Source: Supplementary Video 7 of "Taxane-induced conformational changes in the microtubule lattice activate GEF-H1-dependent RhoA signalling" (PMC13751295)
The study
The authors ask whether taxanes, drugs that stabilise microtubules, affect signalling by the small GTPase RhoA in non-dividing cells. They focus on GEF-H1, a RhoA activator already known to be held inactive on microtubules, and use cultured cells and purified proteins.

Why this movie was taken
To follow GEF-H1 and microtubules in the same living cells before and after a taxane. U2OS cells (human osteosarcoma line) were transiently transfected with GFP-GEF-H1 (left panel) and mCherry-α-tubulin, which labels microtubules (right panel, same field). Contrast is inverted: darker means more signal. Spinning disc microscope, 37 °C, one image every 30 s. The caption says 10 min of baseline, then 10 µM paclitaxel, marked by a pink border and '+PTX'. The clock is mm:ss and runs from 00:00 to 40:00, although the caption gives only 20 min after addition. Scale bar 20 µm.

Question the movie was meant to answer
Does the distribution of GFP-GEF-H1 relative to microtubules differ before and after paclitaxel addition, and if so, how and on what timescale?

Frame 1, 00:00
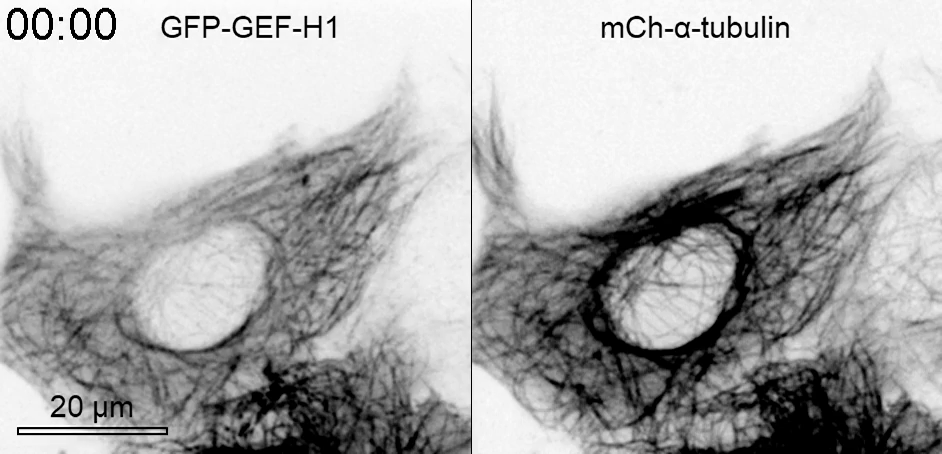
In these interphase U2OS cells, microtubules act as a reservoir for GEF-H1, the exchange factor that loads RhoA with GTP and so promotes actomyosin contraction. Earlier work showed that GEF-H1 is inactive while microtubule-bound and becomes active when released, classically by depolymerisation. Paclitaxel binds β-tubulin on the luminal side of the lattice and stabilises the polymer, so the experiment separates two possibilities: GEF-H1 may stay bound because its track persists, or it may leave because the drug changes the lattice itself.

At baseline, much of the GEF-H1 in the central cell is bound to the lattice. GFP-GEF-H1 traces long, curving filaments that match the tubulin network out to the cell's pointed corners, and even follows faint microtubules crossing the nucleus, which otherwise excludes it. A haze between filaments probably combines a soluble pool with out-of-focus microtubules. Binding does not simply scale with tubulin: the dense microtubule ring around the nucleus is only modestly enriched in GEF-H1, perhaps because those microtubules differ in lattice state or modification, though display saturation makes the ratio uncertain. Expression also varies, with the cell below strongly labelled for both proteins and the one to the right showing microtubules but little GEF-H1. A single frame cannot show exchange or RhoA activity.

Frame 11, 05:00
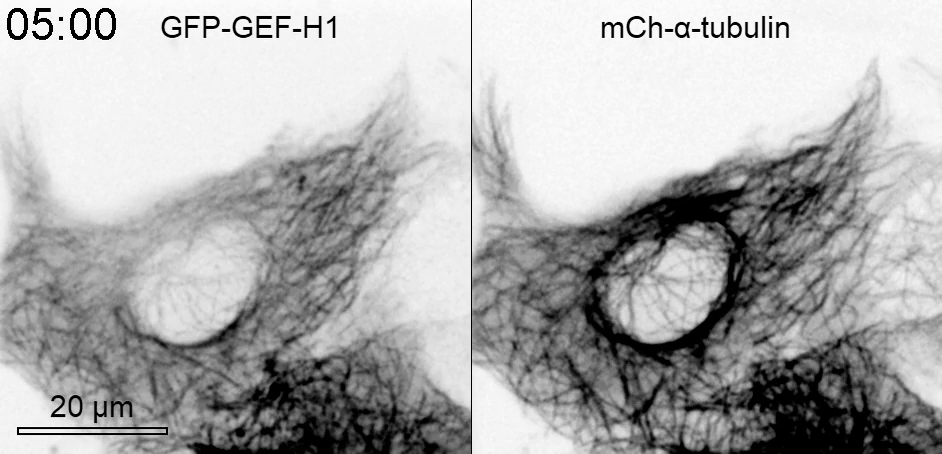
Before any drug, GEF-H1 stays associated with a microtubule network that is itself continually remodelling. Microtubules over the nucleus change course and crossing pattern within minutes, and those along the upper cell margin go from fairly straight and parallel to more wavy. Growth and shortening, motor-driven sliding and bending by actomyosin forces could all contribute; 30 s sampling does not separate them cleanly.

Through this rearrangement, GFP-GEF-H1 still traces filaments matching the tubulin pattern, clearest between the nucleus and the cell's pointed corner, with no sustained shift to a diffuse cytoplasmic pool. GEF-H1 is therefore probably rebinding as the lattice turns over, though some could simply be carried along on moving filaments. The perinuclear ring remains rich in tubulin but only modestly labelled by GEF-H1, so that mismatch is a stable feature of this cell. These five minutes set the control: ordinary microtubule remodelling and imaging do not by themselves visibly strip GEF-H1 from the network.

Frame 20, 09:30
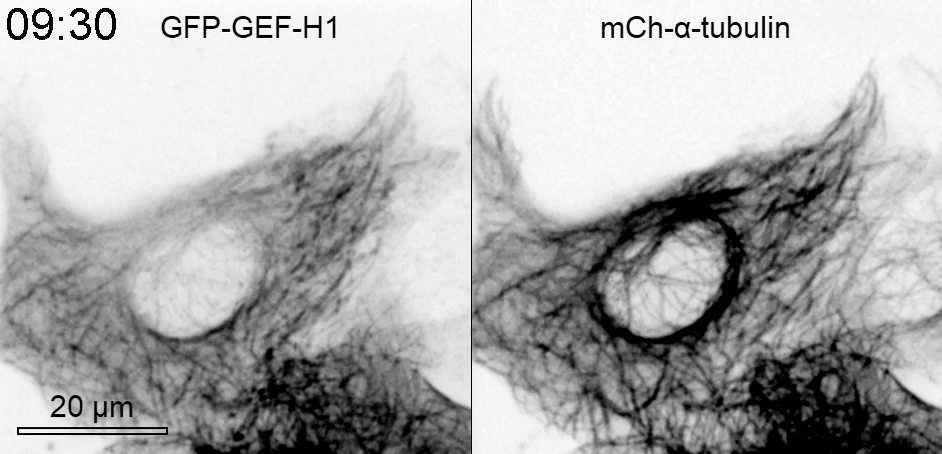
Still without paclitaxel, the cell keeps GEF-H1 on its microtubules as the network goes on rearranging. Microtubules over the nucleus change their angles and crossings from minute to minute, and several come to fan out from one spot there. That spot could be a centrosome lying over or under the nucleus, but without a centrosome marker it could equally be a crossing point. Near the cell's pointed corner, microtubules are drawn into longer, more aligned arcs, and GEF-H1 follows them.

GEF-H1 filaments over the nucleus and in the strongly expressing neighbour look somewhat fainter than at 05:00, but sharpness fluctuates between frames, so slight bleaching or focus drift is likelier than release. The cytoplasmic haze does not clearly rise in exchange, and filaments remain distinct elsewhere. Nearly ten minutes of baseline therefore give a clear test: drug-induced release should reduce filament contrast against the surrounding cytoplasm, while tubulin filaments persist, rather than simply dim the whole cell.

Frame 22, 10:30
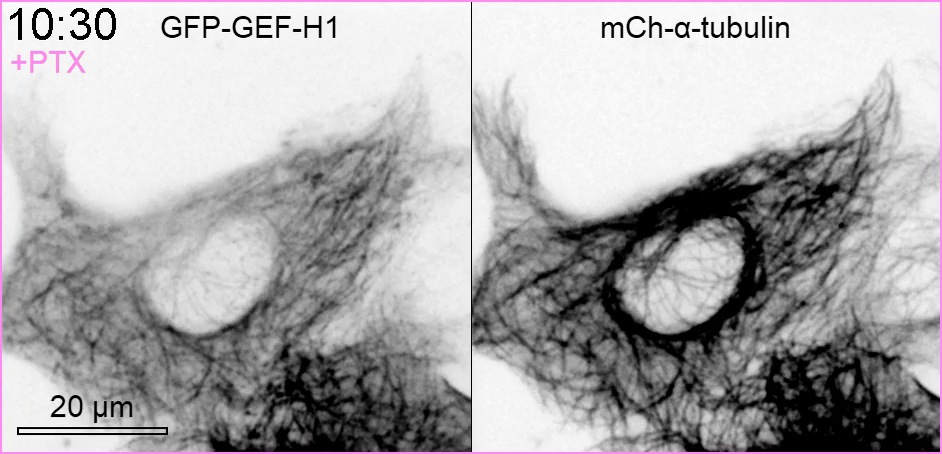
GEF-H1 is still held on its microtubules in this first frame marked with paclitaxel, so the drug has not caused visible release within its first half-minute or so. GFP-GEF-H1 filaments continue to match the tubulin pattern on both sides of the nucleus and faintly across it, while the perinuclear ring stays poorly labelled relative to its tubulin. Paclitaxel must still cross the membrane and reach its luminal site, so too few sites may be occupied yet to affect GEF-H1.

Filaments look crisper than just before addition in both channels, and the whole field has shifted together. A small stage and focus change is therefore likelier than sudden extra binding or polymerisation. This recovery supports the earlier reading that the faint GEF-H1 filaments at 09:30 reflected focus rather than loss. Microtubules still fan from the same site over the nucleus, making a chance crossing somewhat less likely, though not proving a centrosome.

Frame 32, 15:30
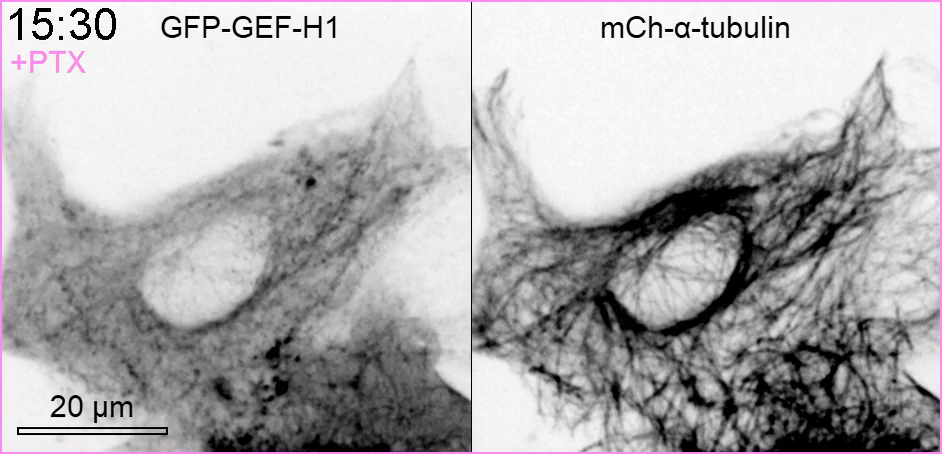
Paclitaxel makes microtubules release much of their GEF-H1 while the polymer survives. The step falls within one 30 s interval: filaments are labelled at 10:30, yet by 11:00 GFP-GEF-H1 has largely given way to cytoplasmic haze, including in the strongly expressing neighbour. GEF-H1 contrast along tubulin drops by about a third to a half, whereas tubulin filaments stay sharp. This split between channels, with haze filling the gaps, argues against focus loss or bleaching. In other U2OS cells paclitaxel also displaced GEF-H1 almost at once [PMC13559774] and, after long treatment, expanded the lattice [PMC11471893], so an altered lattice is a plausible cause, though not shown here.

Release is incomplete: faint streaks persist toward the pointed corner and over the nucleus, and compact puncta remain, possibly aggregates.

Microtubules reorganise more slowly. By 15:30 they form coarser, more separated bundles, and the perinuclear ring has thinned and partly opened, so bundling probably does not cause the release. The central cell also starts changing shape: its free margin beside the neighbour draws in by up to about 1.7 µm, with a microtubule bundle forming along it, and the nearby nuclear boundary moves inward. Released GEF-H1 could drive contraction through RhoA, but activity is not measured here.

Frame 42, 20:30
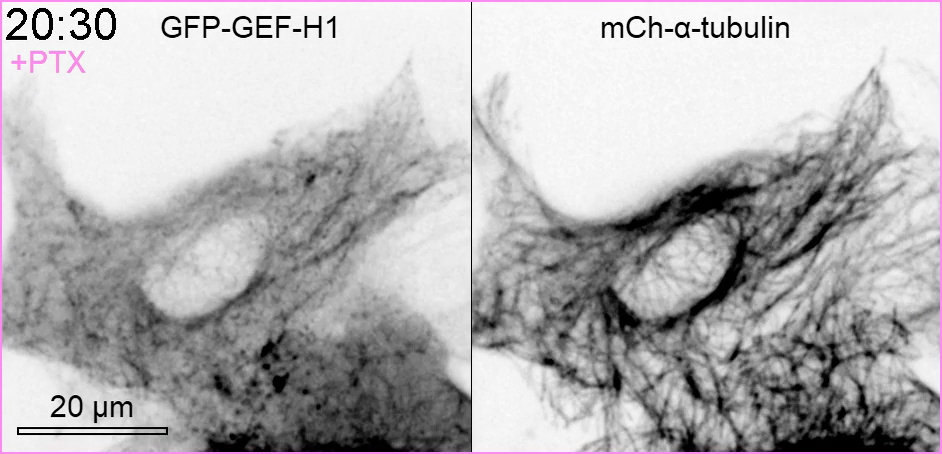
GEF-H1 stays mostly off the microtubules, so its release looks like a sustained new state rather than a brief disturbance. From 15:30 to 20:30 the haze persists in the central cell and in the strongly expressing neighbour while tubulin filaments remain clear, and baseline-like GEF-H1 labelling does not return. Microtubules able to hold GEF-H1 probably stay scarce while paclitaxel occupies the lattice.

A minority remains or rebinds: GEF-H1 streaks follow the bundles running to the pointed corner and look somewhat clearer around 17:00 to 18:00. Bundling itself could explain this, since several weakly labelled microtubules packed together give a visible line, without any recovery of affinity.

The microtubules continue their slower reorganisation. Bundles beside the nucleus align toward the corner. The perinuclear ring has lost definition on the side facing the straight cell margin, but survives as a thick band along the opposite side, with a gap near the end of the nucleus away from the corner.

The central cell is also drawing in locally. Its free margin beside the neighbour has retracted about 3 µm at its fastest point since 10:30, whereas the straight margin holds still, and the tubulin-bounded nuclear area has narrowed from about 10 to 9 µm. RhoA-driven contraction would fit, but so would lost adhesion or pushing by bundled microtubules.

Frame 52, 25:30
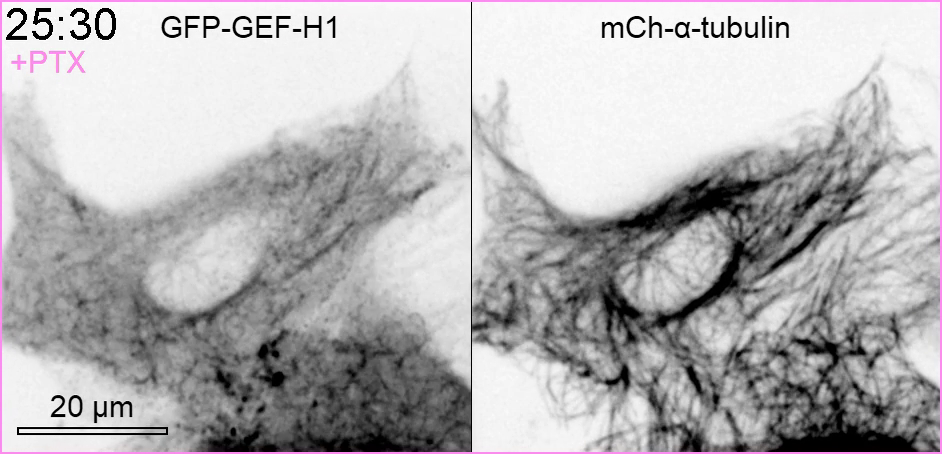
GEF-H1 remains mostly dispersed about 15 minutes into the paclitaxel period, but in the strongly expressing neighbour its residual microtubule-bound fraction has become slightly easier to see, with GFP-GEF-H1 tracing more curved filaments. Streaks along the central cell's bundles toward the pointed corner persist without strengthening. Faint lines also cross the nucleus, where tubulin filaments are thin, so bundling may not explain all of the residual signal. Some sites may still bind GEF-H1 weakly, or a few may have regained it; slightly sharper focus could also contribute. Labelling stays well below baseline, so this is not broad recovery.

Microtubules continue to gather into bundles. The neighbour's filaments become more curled and clustered, with clearer spaces between them, probably because stabilised polymers are bent and grouped by motors or crosslinkers. In the central cell, a thick, nearly continuous band lines one side of the nucleus.

The central cell's free margin beside the neighbour draws in more slowly than before, by about half a micrometre or less at most points. A thick microtubule bundle marks the edge, and a sparse fringe of bent microtubules extends beyond it, perhaps in thin cytoplasm left behind. Retraction is therefore slowing near the neighbour rather than accelerating into collapse of the whole cell.

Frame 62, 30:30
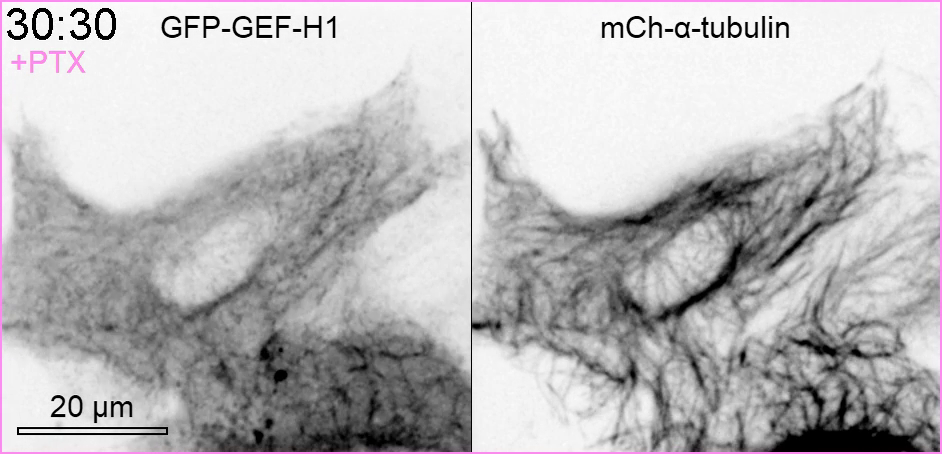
GEF-H1 stays mostly dispersed about 20 minutes into the paclitaxel period, so no broad rebinding follows even though the microtubules persist. A weak bound fraction still traces bundles toward the pointed corner and curved filaments in the strongly expressing neighbour, but it does not clearly increase in the central cell. This makes the residual labelling look more like a small, stable residue, with some focus fluctuation, than the start of broad recovery.

The main bundles persist, including the thick band along one side of the nucleus, but that band is itself carried slowly inward. Thinner microtubules still shift and bend, probably under motor or actomyosin forces.

The central cell keeps changing shape. The end of the nucleus farthest from the pointed corner moves in by about 0.8 to 0.9 µm while the opposite end stays nearly in place, so the nuclear profile shortens and narrows rather than simply travelling. The cell's free margin on the same side draws in by about half a micrometre, now chiefly away from the neighbour. Because the straight margin holds still, stage drift does not explain this. RhoA-driven contraction is possible, but so are ordinary migration, loss of adhesion or pressure from bundled microtubules; neither RhoA activity nor tension is measured.

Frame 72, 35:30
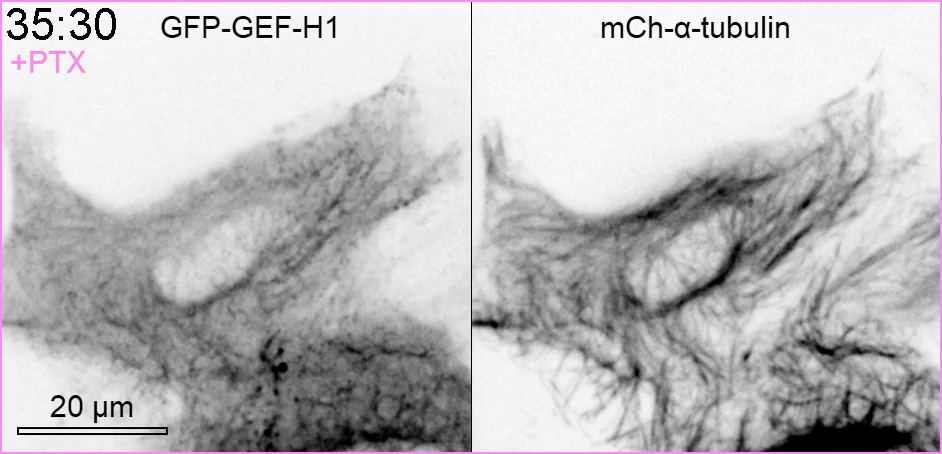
GEF-H1 remains mostly cytoplasmic about 25 minutes into the paclitaxel period, so the released state outlasts the fast redistribution by many times. The residual bound fraction persists too: streaks still follow the bundles toward the pointed corner, and curved filaments in the neighbour are slightly clearer than at 30:30, though less than half as strong relative to tubulin as before the drug. Slight rebinding is possible, but focus changes and fading of the tubulin reporter make so small a gain uncertain. GEF-H1 puncta at the neighbour's edge rearrange into a more elongated, branched cluster; they may be aggregates or vesicle-associated protein.

The stabilised microtubules keep the same overall layout, but it is still being deformed. Thinner filaments and the neighbour's loops bend and shift, so paclitaxel has not stopped the forces acting on them. The thick band beside the nucleus moves inward by almost 1 µm as the nuclear profile narrows further, and the central cell's free margin at the end away from the pointed corner retracts by a similar amount. Shape change therefore continues slowly and on one side, long after GEF-H1 has dispersed; the movie does not show whether actomyosin tension, lost adhesion or the bundles themselves drive it.

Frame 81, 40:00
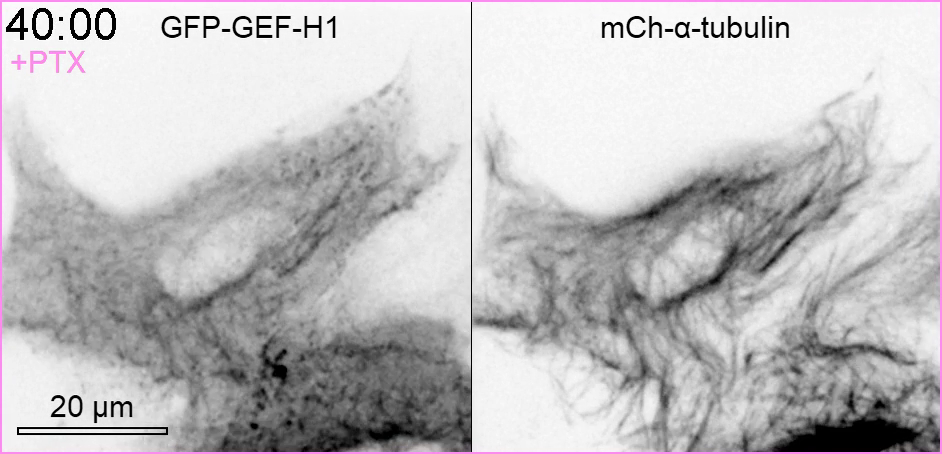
GEF-H1 stays mostly cytoplasmic to the end of the movie, about 30 minutes into the paclitaxel period, so the surviving microtubules never regain their baseline labelling. Streaks along the bundles toward the pointed corner look somewhat clearer by 40:00, while the neighbour's curved GEF-H1 filaments and those over the nucleus fade. These opposite changes, with tubulin also softening and fading, fit a shift in focal plane plus bleaching better than rebinding or further release. Small GEF-H1 puncta become more visible near the corner and could be vesicles or aggregates.

Stabilised microtubules beyond the end of the nucleus away from the corner lie in curved arcs that still shift, while the main bundles nearly hold their places, so forces still act on the more flexible filaments. The central cell's free margin creeps in only slightly further.

Overall, the movie shows substantial release within a single 30 s interval, slower bundling, and a small bound residue. It also shows a slow, one-sided shape change: since 10:30 the central cell's free margin has drawn in by about 3 to 4 µm at several points and the nuclear profile has narrowed by about a third, without collapse of the whole cell. Paclitaxel thus separates GEF-H1 binding from polymer survival. Without washout or a RhoA readout, reversibility and signalling remain untested here.

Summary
In interphase U2OS cells, microtubules hold much of the GEF-H1, a RhoA activator known from other work to be inactive while bound. From 00:00 to 09:30, GFP-GEF-H1 traced filaments matching the tubulin network, even as those microtubules bent and rearranged. GEF-H1 was still bound at 10:30, the first frame marked with paclitaxel. By 11:00, one frame later, much of it had dispersed into the cytoplasm, while the microtubules remained sharp. Release is therefore not explained by loss of polymer; more likely, paclitaxel changes the lattice that GEF-H1 recognises.

Microtubules reorganised more slowly. Coarser bundles were clear by 15:30, and the perinuclear ring had thinned, leaving a thick band along one side of the nucleus. GEF-H1 stayed mostly dispersed to 40:00, with a weak bound fraction on bundles and over the nucleus. Meanwhile the central cell's free margin beside the neighbour retracted, about 3 µm at its fastest point in the first ten minutes and more slowly afterwards, and its nucleus narrowed, while the straight margin held still. RhoA activity was not measured.

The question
Yes, clearly for this field: GEF-H1 follows microtubules before paclitaxel and is mostly cytoplasmic afterwards. The frames at 00:00 and 09:30 show matching filaments. The switch occurs between 10:30 and 11:00, when GEF-H1 contrast along tubulin falls by about a third to a half, and the frames at 20:30, 30:30 and 40:00 show that it persists for roughly 30 minutes. Filaments lost from one channel but kept in the other argue against focus change or bleaching as the main cause. Release is incomplete, as streaks remain at 40:00. This movie alone has few cells, no vehicle addition and no washout. In the study's companion movies, GEF-H1 stays on microtubules after discodermolide, another stabiliser, in a U2OS cell and after vehicle in HT1080 cells, but leaves them within the first marked frame after paclitaxel in an HT1080 cell. That argues against addition or stabilisation alone as the cause, although reversibility, mechanism and downstream RhoA signalling remain untested here.

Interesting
1. The nuclear profile narrows by about a third after paclitaxel, mainly as the microtubule band on one side moves inward, while the nearby free margin retracts. Bundles or RhoA-driven actomyosin might compress the nucleus. The companion discodermolide cell also shows nuclear narrowing while keeping its GEF-H1 bound, so GEF-H1 release may not be needed for it. Confidence in the mechanism is low, because some narrowing preceded the drug and the focal plane may differ. Three-dimensional nuclear imaging with vehicle, GEF-H1 depletion or ROCK inhibition would test this.

2. GEF-H1 puncta, mainly in the strongly expressing neighbour, persist after release without matching tubulin spots. They could be aggregates, condensates or vesicle-associated protein. I am confident they exist but not what they are; overexpression is a serious concern. Endogenous tagging, vesicle markers and photobleaching would help distinguish these.

3. The perinuclear ring is tubulin-rich but only modestly labelled by GEF-H1 at baseline, whereas some bundles keep GEF-H1 after paclitaxel. Lattice state, modifications or other bound proteins may tune affinity; elsewhere GEF-H1 preferred tyrosinated over acetylated microtubules [PMC13559774]. Confidence is moderate for the mismatch, since saturation and bundling distort ratios. Unsaturated ratio imaging with modification staining, and purified GEF-H1 on defined lattices, would test it.

